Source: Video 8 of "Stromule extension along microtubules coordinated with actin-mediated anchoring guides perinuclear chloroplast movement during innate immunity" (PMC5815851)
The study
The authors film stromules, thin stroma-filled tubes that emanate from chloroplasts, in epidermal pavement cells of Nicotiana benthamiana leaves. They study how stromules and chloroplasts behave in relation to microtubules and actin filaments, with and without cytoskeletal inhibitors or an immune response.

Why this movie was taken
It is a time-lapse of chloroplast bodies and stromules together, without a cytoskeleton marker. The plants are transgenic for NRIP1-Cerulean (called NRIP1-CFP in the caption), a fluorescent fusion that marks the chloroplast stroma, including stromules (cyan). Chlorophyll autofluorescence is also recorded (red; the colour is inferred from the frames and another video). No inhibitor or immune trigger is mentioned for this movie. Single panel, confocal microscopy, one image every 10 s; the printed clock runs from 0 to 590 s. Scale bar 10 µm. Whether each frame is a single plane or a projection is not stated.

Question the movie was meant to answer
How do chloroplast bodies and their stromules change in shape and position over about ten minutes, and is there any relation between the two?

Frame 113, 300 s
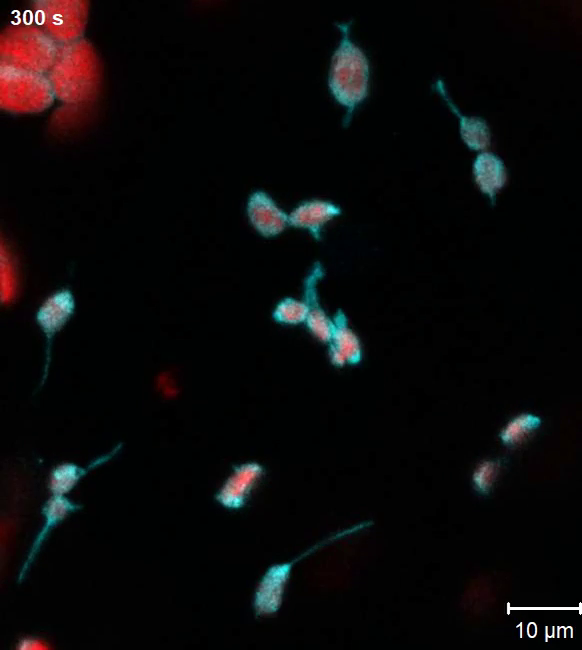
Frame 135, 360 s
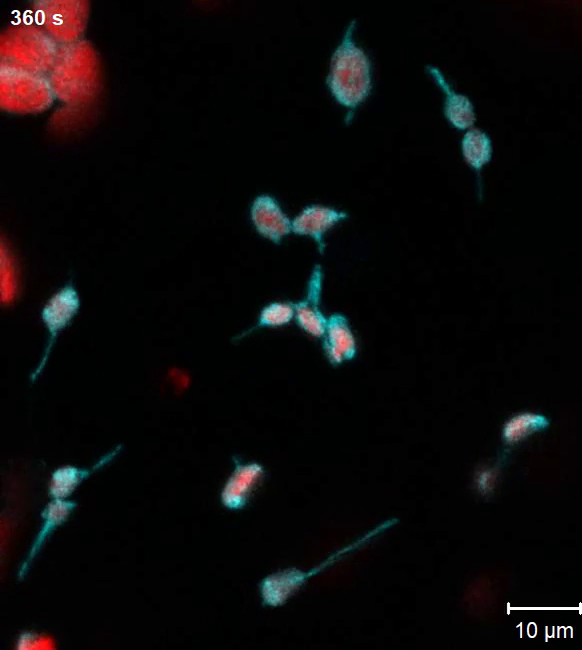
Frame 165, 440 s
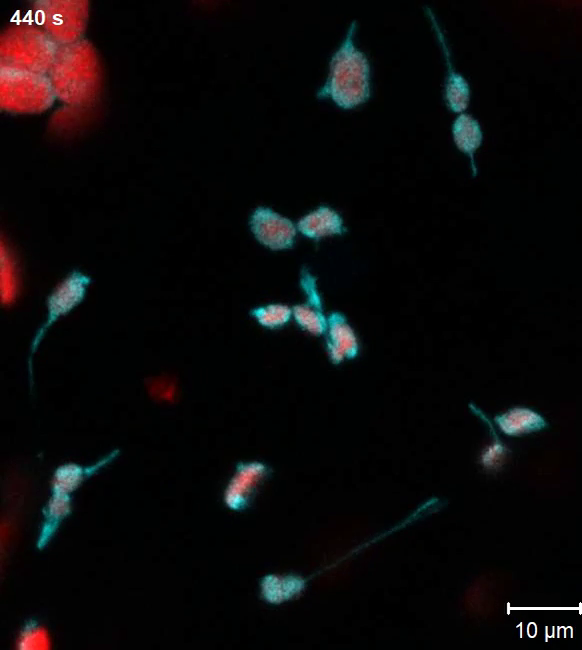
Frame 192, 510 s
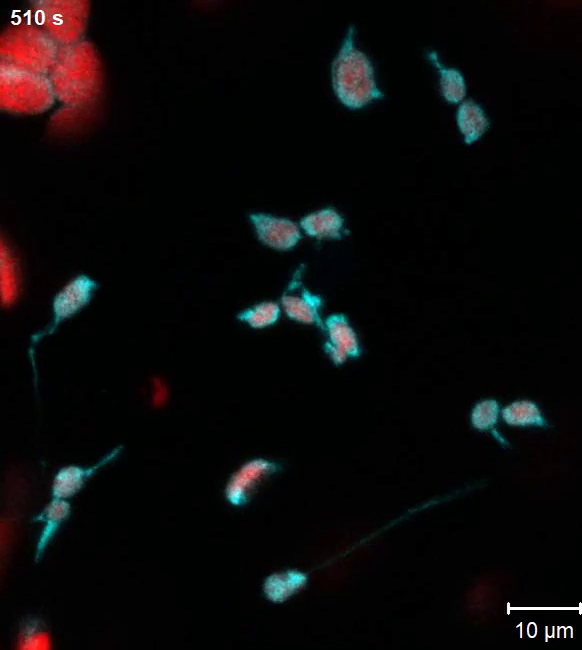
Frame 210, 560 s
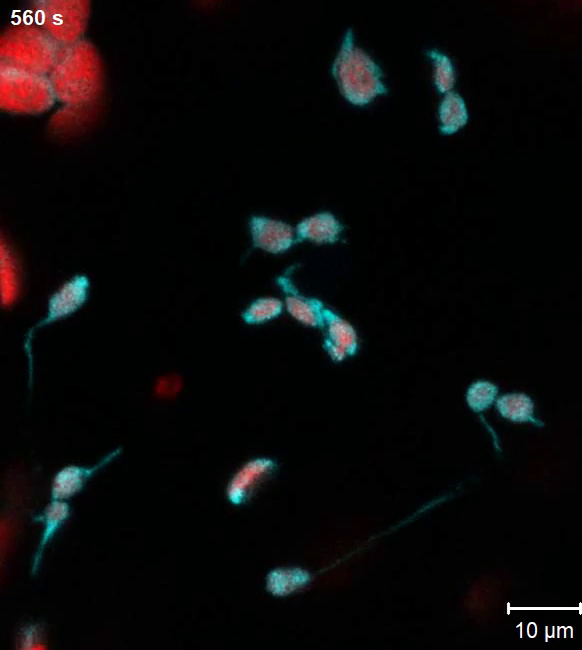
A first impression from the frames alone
Two adjacent chloroplasts travel about 15 µm as one unit although only the front one bears the leading stromule. Seen: the two bodies keep close contact while moving about 15 and 14 µm, turning together, with the leading tube on the front body and a trailing tube on the rear body. Earlier, at 130-210 s, a stromal strand ran alongside both. Inference: they may be mechanically joined by a stromal or membrane tether, be incompletely divided, or ride the same track. If tethered, one stromule could tow a group of chloroplasts.

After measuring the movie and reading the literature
Two touching chloroplasts travel together as a pair
In one leaf skin cell movie, one of five close groups of chloroplasts, a touching pair, travelled about 12 to 16 micrometres together behind a thin tube on the front member, an event the source paper already shows in its Figure 8A and describes as a connected chloroplast moving along with the tube-led one.

The observation is real and already published. What it would take to show towing, cutting the junction or photobleaching one body, cannot be done on a movie, and the indirect tests that could be run gave towing no support.

What is seen: of five close groups of chloroplasts in this movie, one, the upper right pair, travels far as a unit. Over the whole movie the front body is displaced 15.6 µm and the rear 13.9 µm; within the stated window, 11.6 and 12.4 µm. A second tracking with no shared boundary agrees. Spacing stays between 3.9 and 6.5 µm, so the pair is close but not rigid. Step vectors correlate at 0.53 to 0.71 depending on the tracking, against at most 0.31 for time-shifted controls, and two unrelated chloroplasts do not follow the front body. The leading tube is on the front body and points along its path; the rear body has a trailing tube of its own.

What went against towing: there is no clear delay of the rear body at 10 s sampling; tube shortening relates only weakly to speed; sideways coupling in chlorophyll fits a common carrier; and the junction looks no different from two touching blurred bodies. In the same movie, the lower right pair changes its spacing from more than 8 to under 5 µm.

Two of three other movies show a lasting pair, one each. In Video 2 a pair stays 5.4 ± 0.3 µm apart for about 27 minutes while turning 84 degrees. In the untreated panel of Video 10 a pair pivots about a narrow junction, judged by eye. Pairs in Video 7 barely move. Joint long-distance travel repeats in none.

The best reading, at about 50%, is two attached chloroplasts moving in the direction of the front stromule. A shared actin, ER or cytoplasmic track is the main rival; plastids and ER are known to move in tandem. One undivided chloroplast is also possible, since dumbbell plastids occur in pavement cells. Cause and mechanism are untested.

Figure 8A of the source paper shows this pair, marks the rear body with an asterisk and says that a connected chloroplast moved with the stromule-directed one; the Video 8 caption points to the same corner. The authors leave open whether stromules drive or guide. Stromule-led dragging behind a nucleus has also been suggested. Only the coupling numbers are added here, for one pair, so I score it low.

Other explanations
Shares are exclusive of each other and of the 50% above.
1. Shared carrier without a link, both bodies on one actin, ER or cytoplasmic strand (about 27%). FOR: zero lag; sideways coupling in chlorophyll; movement halts with cytochalasin D in the paper; plastid-ER contacts give tandem motion (PMC10726010). AGAINST: the lasting, pivoting pair in Video 2 (n = 1).
2. One undivided dumbbell chloroplast (about 15%). FOR: dumbbell plastids in wild-type Arabidopsis pavement cells (PMC5821325); similar areas, about 15 and 17 µm². AGAINST: two rounded bodies with different brightness at the start, though focus could cause that. No division marker.
3. Folded-back front stromule hooking the rear body (about 6%). FOR: strand beside both at 110-240 s. AGAINST: not visible during the run.
4. Drift, repeated frames or tracking artefact (about 2%). AGAINST; the shared-boundary artefact of the first tracking was checked and excluded.
Counter-case in the same movie: the lower right pair is 7.4-8.8 µm apart with stroma between until at least 400 s, then closes to about 4.3-5 µm as its rear body moves about 11 µm.

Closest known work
Nearest: PMC5815851 (source; passages and figures opened): same pair, same event, already called connected. Left over here are only the coupling numbers and the later part of the run.
PMC5498514 (passages opened): plastids follow a moving nucleus as if 'dragged' by stromules; the partner is a nucleus, not a second plastid.
PMC10726010 (passages opened): plastid-ER contacts give tandem behaviour; a rival cause, no towed pair in the passages read.
PMC4719081 (passages opened): disputes exchange between independent plastids and reads linked bulges as one plastid; no towing in the passages read.
PMC5821325 (passages opened): dumbbell pavement-cell plastids, and tube-linked bodies in arc6.
PMC11376375 (passages opened): interconnected amyloplasts read as single replicating ones; different tissue.

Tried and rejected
Lag analysis for a front leader: none clear at 10 s.
Tube shortening as the source of motion: r = -0.33, weak, and tube length is unreliable when it leaves focus.
Bridge brightness and width: cannot separate a bridge from blur.
Slack-link hint: in the first tracking, 8 backward steps of the front (-0.54 µm) left the rear still (+0.03 µm). With disc tracking only 2-4 such steps remain, and in cyan the rear moved back too (-0.23 to -0.35 µm), so the hint is dropped.
Tracking of the mid-top and lower left pairs merged objects and was discarded; the 'left' reference also failed. So coupling of those groups is not measured.
Tracking of the Video 10 DMSO pair failed for lack of memory; that pair is described by eye only.

